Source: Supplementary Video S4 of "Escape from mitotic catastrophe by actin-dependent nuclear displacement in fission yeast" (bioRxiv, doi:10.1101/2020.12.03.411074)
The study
The authors use fission yeast (Schizosaccharomyces pombe) mutants that arrest in mitosis, and ask how the nucleus is positioned during the arrest and which parts of the cytoskeleton matter. The main strain is cut7-22, a temperature-sensitive mutant of the Kinesin-5 Cut7; without Cut7 activity, spindles are monopolar.

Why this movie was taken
To follow the nucleus and the contractile actomyosin ring (CAR) together in a live cut7-22 cell. Cells were grown at 27°C and shifted to 36°C for 2 h before filming. Green is Rlc1-GFP (type II myosin regulatory light chain, CAR marker). Magenta is two markers in one colour: Cut11-mRFP (nuclear envelope, also the mitotic spindle pole body) and mCherry-Atb2 (α2-tubulin, microtubules). Single merged panel, long cell axis horizontal. The printed clock runs from 0 to 40 min, with 0 at the start of filming. The true frame interval is not stated, and the first and last frames show no scale bar.

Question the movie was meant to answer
Where is the nucleus along the cell axis over time, what does the Rlc1 signal do, and how do their timings compare?

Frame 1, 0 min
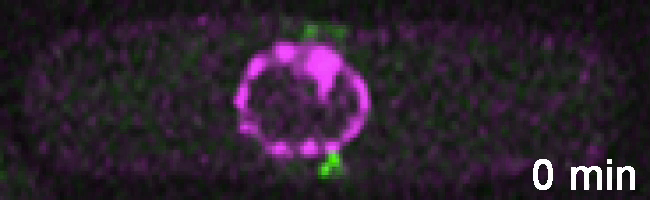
Fission yeast divides by closed mitosis: the nuclear envelope stays intact while spindle pole bodies embedded in it build a spindle inside the nucleus. Normally Kinesin-5 Cut7 slides antiparallel microtubules apart to separate the poles. Meanwhile, cortical nodes seeded by Mid1, which leaves the interphase nucleus, recruit myosin II and actin and condense into a ring at the cell middle, so nuclear position helps set the division plane. In cut7-22 at 36°C the poles stay together, and the spindle checkpoint delays anaphase. The experiment asks whether the nucleus holds its central place during that delay, and how any movement is timed against the ring.

This cell is already in mitosis with an apparently monopolar spindle. Cut11 outlines a closed, round nucleus, and one bright mass on the envelope tapers into a short spike pointing into the nucleoplasm, probably unseparated poles with microtubules growing from them, though Cut11 and tubulin share a channel. No cytoplasmic microtubule bundles stand out, as expected in mitosis. The nucleus sits near mid-cell. Rlc1 is concentrated at the cortex on both sides of it, strongly on one side and faintly on the other, consistent with an assembling or assembled ring cut in cross-section. The ring is still wide, with no visible ingression, and the nucleus lies within its plane, slightly off-centre.

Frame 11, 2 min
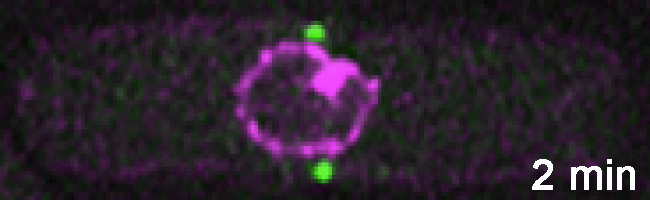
The ring appears to be finishing its assembly while the cell remains in mitosis with its poles unseparated. Rlc1, loose and uneven at the cortex two minutes ago, has gathered into one compact spot on each side of the nucleus, with the fainter side catching up. This is what a tight ring looks like in cross-section, and it favours the "assembling" reading of the first frame. Myosin II pulling on actin filaments between nodes probably drives this compaction, though a small focus change could add to the sharpening. The spots are no closer together, so the ring is not yet constricting.

The nucleus stays in the ring plane with no clear net movement along the cell. The pole and microtubule mass has shifted along the envelope toward one cell end, its spike is shorter and blunter, and the envelope beside it is flattened and angular. Microtubule forces on the envelope could cause this, as could rotation of the nucleus.

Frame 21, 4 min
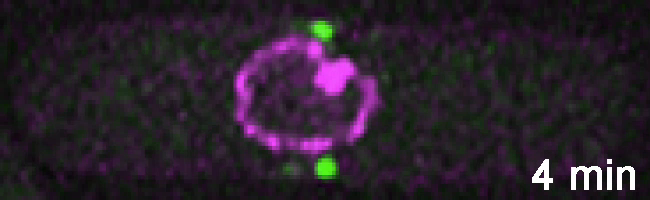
The cell is holding in mitosis: the poles still look unseparated, the nucleus stays in the ring plane with no net movement along the cell, and the ring waits at full width. The two Rlc1 spots remain compact and equally far apart, so myosin II is gathered in the ring without visibly constricting it. In wild-type cells too, a completed ring pauses before constriction, so a wait this short does not yet indicate a defect.

The envelope, by contrast, is deforming from minute to minute. At 3 min the nucleus was angular and the pole and microtubule mass was stretched along the envelope; by 4 min the outline is rounder, the mass compact, and the envelope dips inward around it. This reversibility suggests a flexible envelope under brief local forces, perhaps from short microtubules growing and shrinking at the poles, although rotation or tilt through the focal plane could contribute. Whatever their source, these forces have not shifted the whole nucleus.

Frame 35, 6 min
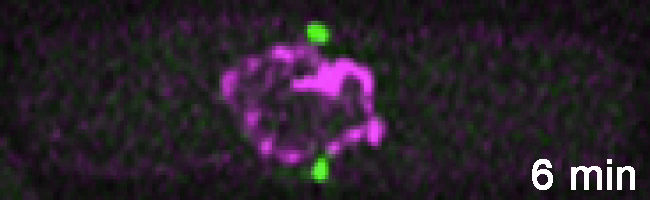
The monopolar array appears to be growing and straining the closed envelope, still without relocating the nucleus. At 5 min the pole and microtubule mass still sat in the inward dent. Within the next minute it lengthened: a straight spike now projects into the nucleoplasm, and a bright arm arches from the mass along the inside or surface of the envelope toward one cell end. The spike is probably a microtubule bundle growing from the unseparated poles; the arm could be a bent bundle, Cut11-rich membrane, or both.

The nuclear outline has become angular, with corners toward both cell ends, and Cut11 is broken into patches. Microtubules pushing from inside could create some corners, but no bundle visibly reaches the far one. Rotation or an oblique section through a wrinkled envelope could also explain the patchiness, so it does not show rupture.

The nucleus still spans the ring plane, and the Rlc1 spots are as far apart as before: the ring is holding without constricting.

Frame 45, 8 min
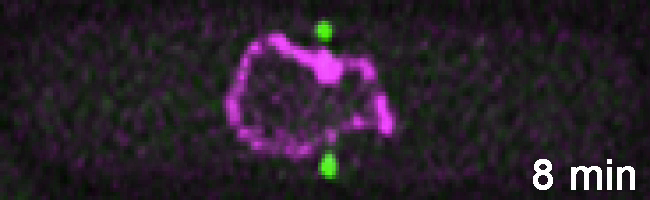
The monopolar array is redirecting its microtubules while the mitotic delay continues. The inward spike and arched arm seen at 6 min had shortened or left focus by 7 min, when the mass was compact and the envelope rounder. By 8 min a thick, straight bar runs from the mass to a corner of the envelope, and the membrane beside it is flattened. This is probably a new or swung microtubule bundle bracing the envelope from inside, and it supports microtubule pushing better than the earlier deformations did. Bright folded membrane or rotation could still mimic it.

A bright Cut11/tubulin patch persists at the opposite corner, compact at 7 min and elongated at 8 min. It may be a membrane fold or bundle tip; a separated pole cannot be excluded, but no spindle visibly links it to the main mass.

The nucleus still straddles the ring plane without net displacement relative to the ring, and the Rlc1 spots stay essentially as far apart: constriction has not visibly begun.

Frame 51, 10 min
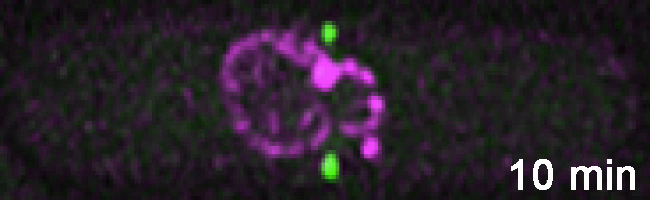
The closed nucleus is changing from an angular shape to a two-lobed one, with most of its outline now on one side of the ring plane. By 9 min the thick bar had faded, and the pole and microtubule mass formed a wedge pointing into the nucleoplasm, consistent with a bundle shortening or leaving focus. By 10 min the mass is compact again, at the notch between a large rounded lobe and a smaller one, with a cleft opposite it. The ring cannot be squeezing the nucleus directly: the Rlc1 spots remain as far apart as before. Microtubule forces probably folded the envelope, though an oblique section through a dented nucleus could look the same, so this is not evidence of division.

The Cut11/tubulin patch at the far corner now sits as a dot just outside the small lobe, perhaps the tip of a membrane protrusion; a displaced pole remains possible. The larger lobe's bias away from the ring is slight and could be shape change, so it is only a hint of displacement.

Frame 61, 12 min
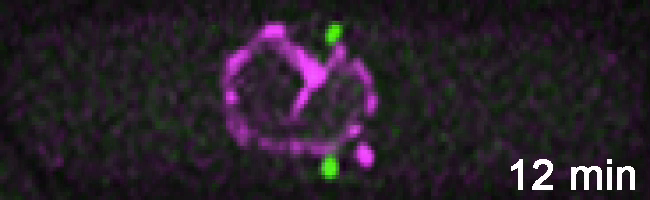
The monopolar array is regrowing inside a nucleus that has recovered a single outline. By 11 min the cleft opposite the poles had gone, so the two-lobed shape at 10 min was a transient fold or oblique section, not a step toward division. A spike then emerged from the pole mass and had lengthened by 12 min, probably a microtubule bundle growing into the nucleoplasm. A second, straight arm runs from the mass to a bright, sharpened corner of the envelope, consistent with a bundle pushing there, though Cut11-rich membrane could contribute. The mass now lies at the base of a deeper inward notch, perhaps pushed in by reaction to these forces. A short arm toward the ring may be the notch wall or a cytoplasmic microtubule.

The patch at the far corner merged with the envelope at 11 min and is again a separate dot, favouring a membrane protrusion moving through focus.

The nucleus keeps its slight bias to one side without further net movement, and the Rlc1 spots remain equally far apart: the ring is still not constricting.

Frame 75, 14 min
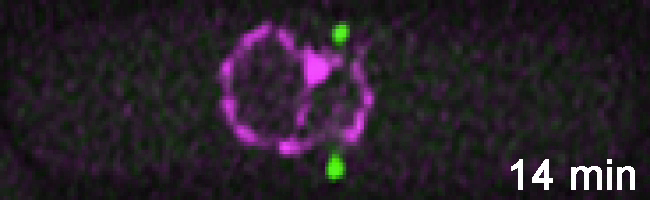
The monopolar array has remodelled again. The thick arm bracing one corner of the envelope thinned by 13 min, and that part of the envelope is now smoothly rounded. Loss of the arm together with the corner fits a microtubule bundle that had been pushing there, though a change of focal section could remove both. The inward spike also faded to faint traces at 13 min. By 14 min a thin, broken line runs from the pole mass almost to the opposite envelope, probably a slender bundle regrowing across the nucleus, or one partly in focus. It need not be a dividing membrane.

The patch at the far corner joined the envelope as a pointed tip at 13 min and is no longer distinct, which further favours a membrane protrusion over a separated pole. The faint gaps in Cut11 shift from minute to minute, so they do not show rupture.

The nucleus still spans the ring plane, but its centre now lies about 0.3 of a nuclear width to one side. Much of this growing offset comes from the ring: since 6 min both Rlc1 spots have crept together away from the nucleus, by about 0.15 of its width, with no matching shift of the cell ends. The ring is therefore probably not yet firmly anchored along the cell. The spots stay equally far apart: still no constriction.

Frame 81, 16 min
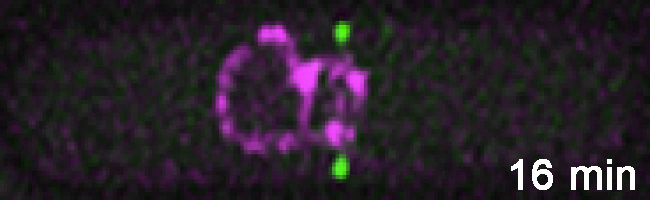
The monopolar array now spans the nucleus while the envelope folds around it. At 15 min the pole mass was a broad wedge, with a short inward spike and a thick arm reaching the envelope's corner on the larger, off-ring side. By 16 min that arm has thinned, leaving a bright cap at the corner, and a continuous, straight line crosses from the mass to the opposite envelope. This strengthens the case that the broken line at 14 min was a microtubule bundle, although a deep membrane fold seen edge-on could look similar.

The smaller lobe, on the ring side, has shrunk and crumpled. A bright tip that reached almost to one Rlc1 spot at 15 min has drawn back, and bright patches mark the lobe's corners, either Cut11-rich folds or bundle ends.

The nucleus and ring are separating further. The pole mass, the leading envelope and the ring-side lobe have all edged toward the same cell end while the ring has crept slightly the other way, so the nuclear centre is now about two fifths of a nuclear width from the ring. The small lobe still crosses the ring plane. The Rlc1 spots remain as far apart as before, so neither constriction nor cutting accounts for the separation.

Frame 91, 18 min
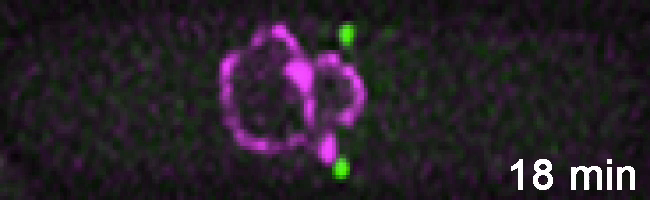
The closed nucleus keeps its two-lobed form while its microtubules and envelope remodel around the unseparated poles. The small lobe straddling the ring, crumpled at 16 min, smoothed by 17 min and is now rounded, so its collapse was reversible or reflected an oblique section. Over the same minute the pole mass stretched into a long wedge and the large lobe came to a point toward the cell end; by 18 min the mass is shorter and that point has gone. A brief push by a microtubule bundle could explain the point, but no clear bundle reaches it.

The line from the poles is now slightly curved and follows the boundary between the lobes, so I would treat it less confidently as a bundle: an infolded envelope fits as well. Near its far end, a bright patch has lengthened outward almost to one Rlc1 spot, perhaps a membrane protrusion containing microtubules. Proximity does not show attachment to the ring.

Neither the nucleus nor the spacing of the Rlc1 spots has changed appreciably: no net displacement, no constriction.

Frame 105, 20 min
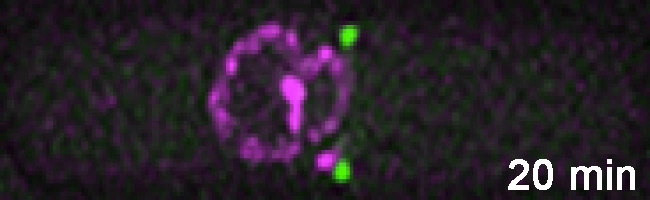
The nucleus continues to separate from the ring. Both its leading edge toward the cell end and its trailing edge at the ring shift the same way, stepwise over the two minutes. This fits displacement better than shape change alone, though the small lobe has also narrowed. The step is about a tenth of the nucleus's width and leaves the nuclear centre nearly half a nuclear width from the ring, so only the rim of that lobe still reaches the ring plane. Since the Rlc1 spots are no closer together, ring constriction is not pushing it.

The poles sit deeper in their notch. By 19 min a tapering spike extends from them, and by 20 min it is slender and straight, ending inside the nucleus. This restores the microtubule-bundle reading that I doubted at 18 min; any force it exerts on the envelope is inferred.

The Cut11/tubulin patch by one Rlc1 spot has become a compact dot, apparently separate from the nucleus, and stays beside the ring as the nucleus shifts. It may be tethered membrane joined out of focus; a displaced pole remains possible.

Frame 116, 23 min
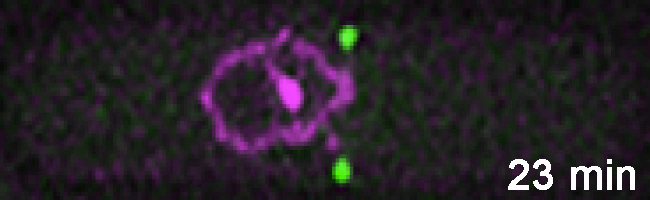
The envelope resolves one puzzle: the patch beside the ring belongs to the nucleus. By 21 min it is joined to the envelope by a broad-based, pointed protrusion reaching one Rlc1 spot. By 22 min the protrusion has thinned, its tip overlapping that spot, and by 23 min only a faint stub remains short of the ring. This favours tethered membrane, possibly with microtubules inside, over a displaced pole; whether it ever attached to the ring is unknown.

The separation of nucleus from ring has slowed. The leading edge moved back slightly, then advanced by 23 min while the trailing edge stayed at the ring, so the nucleus elongated, with a point toward each cell end, more than it travelled.

The pole mass shortened from a wedge to a compact body lying within the outline, so the poles may be in a deep infold or seen face-on. A thin line now links it to the envelope, either a cleft wall or a microtubule bundle. The ring shows no clear constriction.

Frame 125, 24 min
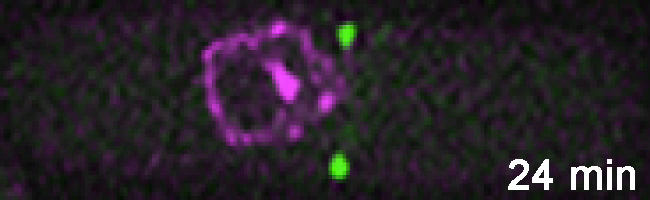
The nucleus is shortening and wrinkling rather than sliding farther from the ring. The point facing the cell end has flattened into a broad face with a corner, while the ring-side lobe has pulled in to a faint rim that only just reaches the ring plane. Because the leading edge has not advanced, this is mainly a shape change, as the 23 min elongation was.

The ring-side envelope has changed from a continuous line to a fainter, patchy outline with bright spots. These may be Cut11-rich folds or microtubule ends; a wrinkled surface grazed by the focal plane would also look patchy, so this does not show rupture. The stub near the ring is no longer visible, either retracted or out of focus.

The pole mass has lengthened into a wedge tapering into the larger lobe, while the thin line linking it to the envelope has gone, consistent with remodelling microtubules or a cleft leaving focus. The Rlc1 spots remain essentially as far apart: no clear constriction.

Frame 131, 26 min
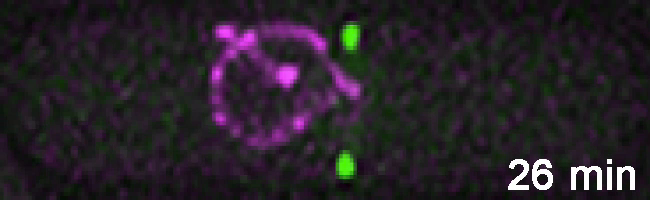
The monopolar array has sent a thin line of signal from the poles to the opposite envelope, and the nucleus has bulged where it arrives. At 25 min the pole mass was still a wedge tapering in that direction, inside a rounder nucleus. By 26 min the mass is compact, the faint line runs from it to the envelope on the cell-end side, and a bright dot sits just outside in line with it. This is probably a long microtubule bundle pushing out a membrane protrusion, and is among the clearest signs of pole-to-envelope pushing so far. A Cut11-rich fold remains possible; a separated pole seems less likely but is not excluded.

The wrinkled ring-side lobe has become a smooth point whose tip reaches slightly past the ring plane, so the wrinkling at 24 min was reversible. The whole nucleus has not moved farther from the ring, and the nearly unchanged spacing of the Rlc1 spots shows no clear constriction.

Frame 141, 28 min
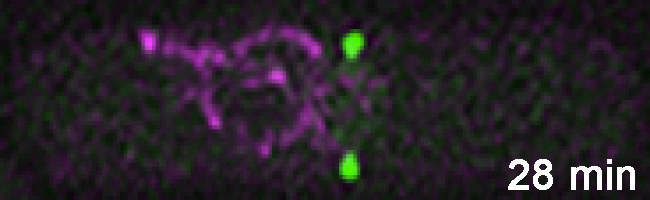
The nucleus is extending a thin protrusion toward the cell end while its body clears the ring plane. The dot outside the envelope advanced at a fairly steady pace, travelling over half a nuclear width in two minutes, and a narrow stalk now joins it to the envelope. This strengthens the reading of a growing microtubule bundle drawing out a membrane tether. The line back to the poles fanned out at 27 min and is now broken, so bundle continuity is uncertain, and a displaced pole at the tip remains possible.

By 27 min the ring-side point had rounded up, leaving a dot just beyond the ring, probably tethered membrane. The leading edge and pole mass have also edged toward the cell end, so this is modest displacement plus retraction. The pole mass has lost about a third of its signal, more than the envelope has, so microtubules there may be disassembling. The envelope now looks faint and gapped, but defocus could explain that; rupture is not shown.

The ring is starting to constrict: the Rlc1 spots are about 5% closer together than at full width. Rlc1 in the two cross-sections has also risen by about half since 22 min. Focus could contribute, but myosin II joining the ring is plausible, because Rlc1 serves both Myo2 and Myp2 (PMC7710916).

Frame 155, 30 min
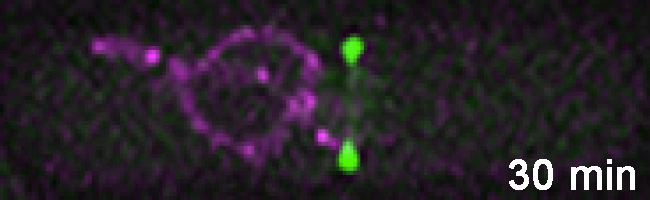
The ring is now clearly constricting, and the nucleus is already beside it rather than inside it. The Rlc1 spots draw closer in each of these two minutes, by roughly a tenth in total, which confirms the onset seen at 28 min. Myosin II pulling on ring actin is the likely driver. Because the nuclear body cleared the ring plane first, closure did not squeeze it out.

The leading envelope and the poles have shifted further toward the cell end, while the trailing envelope has stayed almost in place, so the nucleus has partly expanded as well as moved. Its outline is again nearly continuous, supporting defocus over rupture at 28 min.

The protrusion's tip keeps advancing toward the cell end, but about a third more slowly than over the previous two minutes; the protrusion is now beaded and over half a nuclear width long. A microtubule bundle probably extends it, but no clear line reaches the compact pole mass. On the ring side, a beaded strand joined the envelope to one Rlc1 spot at 29 min; a dot and short link remain, probably trailing membrane that the ring could trap.

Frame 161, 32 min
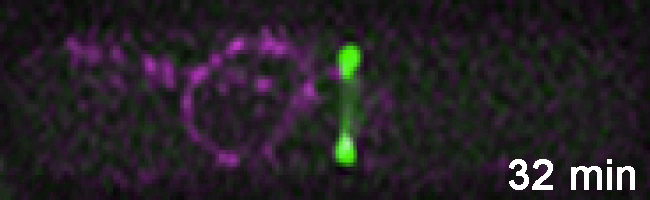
The ring keeps constricting while the nucleus sits beside it, still whole and on one side. The Rlc1 spots close in during both minutes, by roughly a sixth in total, and Rlc1 now forms a nearly continuous line between them. A shrinking ring would concentrate myosin II and bring more of its circumference into focus. In-plane Rlc1 has risen by over a quarter in these two minutes; a single plane cannot tell how much is concentration and how much is new recruitment.

The nuclear body and the compact pole dot show no clear net movement away from the ring, so closure is not visibly driving displacement now. The protrusion's tip still advances toward the cell end, but more slowly than before, and its signal has become dim and broken. At 31 min a faint trail ran from the poles toward its base, modest support for a microtubule bundle inside it.

The dot and link at one Rlc1 spot have gone, so trapping there was not seen. A small Cut11/tubulin dot now touches the opposite spot, possibly another strand of trailing membrane, but no continuous link reaches the envelope.

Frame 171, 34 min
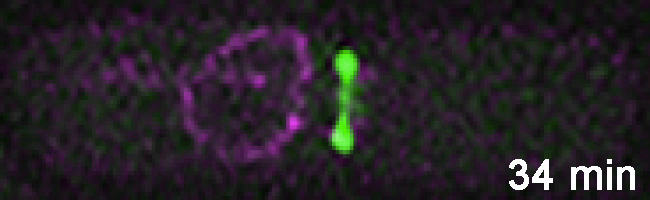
The ring closes at a steady pace while the nucleus stays intact beside it, so the nucleus is being left on one side of the division plane rather than cut. The Rlc1 spots close in by nearly a fifth over the two minutes, much the same distance as in the previous two, and the line between them brightens as the shrinking ring packs its myosin II together. The nuclear body and compact pole dot barely move, and a gap still separates the envelope from the ring, so constriction is not visibly pushing the nucleus.

At 33 min a faint line ran from the poles to the envelope where the protrusion emerges, the best support yet for a microtubule bundle inside it. The protrusion's far end then faded, leaving a short, diffuse trace by 34 min, so the bundle may have shortened or left focus.

The ring-facing envelope, faint and gapped at 32 min, is again nearly continuous, which argues against lasting rupture. The Cut11/tubulin dot touching the ring disappeared by 33 min, so trapping still was not seen.

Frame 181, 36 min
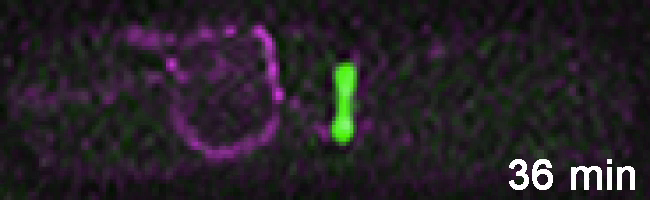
The nucleus moves farther from the division plane as the ring closes, so its displacement has resumed after a near-standstill. Both ends of the nucleus shift toward the cell end in each minute. The ring-facing envelope shifts more, so the nucleus also shortens along the cell and its gap from the ring nearly doubles. With no visible contact, direct pushing by the ring is unlikely, but cytoplasm displaced by ingression could contribute. The Rlc1 spots close in by over a quarter, merging toward one short bar, consistent with myosin II packing into a smaller ring.

The envelope also grows new extensions. A dot at its cell-end corner becomes a strand along the cortex by 36 min, while a dim beaded trail persists beside it, so the older protrusion had probably left focus rather than collapsed. On the ring side, a faint branch at 35 min becomes a broken trail reaching one Rlc1 spot. This may be tethered membrane, with or without microtubules; trapping remains unproven. The pole dot has dimmed, probably through defocus.

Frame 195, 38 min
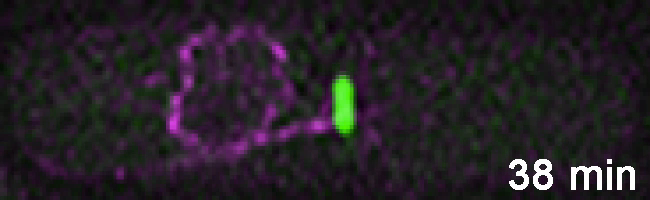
The cell now has a continuous strand between the nuclear region and the closing ring, while the nucleus has stopped moving away. By 37 min a straight strand tipped with a dot extends from the nucleus's ring-side corner. By 38 min it is thicker and meets the Rlc1 bar, and in line with it a faint trail skirts the nucleus toward the cell end. A membrane tether fits, probably stiffened by microtubules. Because the line runs past the nucleus, a cytoplasmic microtubule bundle is also plausible: in wild type, microtubules grow from the division site late in mitosis. A faint beaded strand beyond the ring at 37 min fits that idea too, but Cut11 and tubulin cannot be separated here. Contact alone does not show trapping or cutting.

The Rlc1 bar shortens by about a quarter, so constriction continues. The cell-end envelope stays put and wrinkles, while the ring-facing side comes to a faint point slightly nearer the ring. The displacement seen by 36 min has therefore not continued. The cortical strand at the cell-end corner has gone, and no compact pole mass is distinct.

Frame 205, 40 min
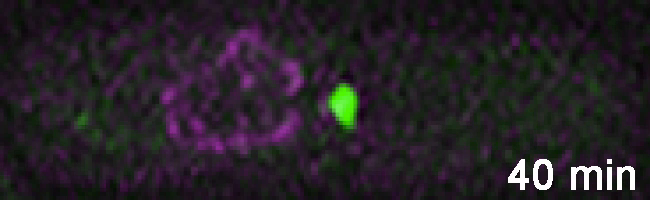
The ring is nearly closed, with the undivided nucleus entirely on one side. The Rlc1 bar shortens by about a quarter again and ends as a compact, tapered spot, as expected when myosin II packs into a very small ring.

The strand linking nucleus and ring breaks up. At 39 min a short piece with a bright dot touches the ring, separated from the envelope by a gap, while a faint segment emerges roughly in line beyond it. A line threading the ring suits a cytoplasmic microtubule bundle, though a membrane tether remains possible. By 40 min only a faint trace remains, through disassembly, retraction or defocus; cutting is not shown.

The nucleus moves no farther away; its ring-facing edge lies slightly nearer the ring as its outline broadens. The envelope is dim and gapped, but earlier gaps reversed.

Overall, the nuclear centre was already about half a nuclear width from the full-width ring at 20 min, and the body cleared the ring plane by about 27-28 min, just as constriction began, so closure did not initiate displacement. Completed division would probably leave one daughter without a nucleus, but the movie ends first.

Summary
Fission yeast keeps its nuclear envelope closed in mitosis, and Kinesin-5 Cut7 normally separates the poles. Here the poles looked unseparated, and the main pole and microtubule mass repeatedly sent short bundles against the envelope, which formed corners, lobes and infolds that reversed within minutes (0-26 min). Separate colours would be needed to prove which signal was microtubule. Myosin II compacted into a tight ring by 2 min around a nearly central nucleus, then held at full width for about 25 min. Meanwhile nucleus and ring moved apart: the nucleus toward one cell end, the unconstricted ring a little the other way. The nuclear body cleared the ring plane by about 27-28 min, as a thin, probably microtubule-filled protrusion extended toward the nucleus's end of the cell (26-30 min). Constriction began near 28 min, was clear by 30 min, then ran steadily and was nearly complete at 40 min. The nucleus moved farther at 34-36 min, then stopped. It remained undivided on one side.

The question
The movie answers the timing clearly and the cause only partly. The nuclear centre lay about 0.15 of a nuclear width from the ring plane at 0 min, a fifth at 10 min, a third at 14 min, half at 20 min, three quarters at 30 min, about one full width at 36-38 min and slightly less at 40 min. The Rlc1 spots kept their spacing until about 25 min. Displacement therefore began, and mostly occurred, before visible constriction, which rules out closure as its initiator but not an influence of the unconstricted ring. Up to 14 min most of the separation came from the ring shifting, and up to 28 min about half did; afterwards the nucleus did the moving. Part of the final distance was added during constriction (34-36 min), so closure could contribute late. One cell cannot show which cytoskeleton is responsible. In the study's latrunculin A movie, however, the envelope still deforms around persistent bundles while the nucleus stays central, so F-actin appears necessary for displacement but not for the deformations.

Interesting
First, the long protrusion points the way the nucleus travels, as a similar one does in another cut7-22 movie of the study (S2). A bundle pushing off that cell end should drive the nucleus back, and in latrunculin A the nucleus makes protrusions without travelling. The protrusion is probably not the engine; pulling or pushing through actin connected to the ring is a better candidate. Confidence is moderate. Separate colours for tubulin and Cut11, plus laser cutting of cables or protrusions, would test it.

Second, the pole and microtubule mass shrinks to a small dot between 24 and 30 min, losing over half its signal while the envelope loses about a fifth, so bleaching is not the whole reason. Over the same minutes Rlc1 rises in the ring and constriction starts; a strand later threads the ring (39 min). The cell may be leaving mitosis without separating its poles. Confidence is low to moderate, because defocus also dims signals. Cyclin B (Cdc13), Mad2 and septation-network markers, imaged in z-stacks, would test this.

Third, the ring does not follow the departing nucleus; it creeps away by about a fifth of a nuclear width, both Rlc1 spots together, before it constricts. Wild-type rings did not slide in another study, whereas rings lacking the paxillin Pxl1 did until the septum formed (PMC4489101). Here nucleus and ring may be pushing or pulling against each other, or the waiting ring may be poorly anchored. I am confident of the shift, less of its cause. Displacing nuclei before and after ring assembly, while imaging Mid1 and continuing through septation, would test it.

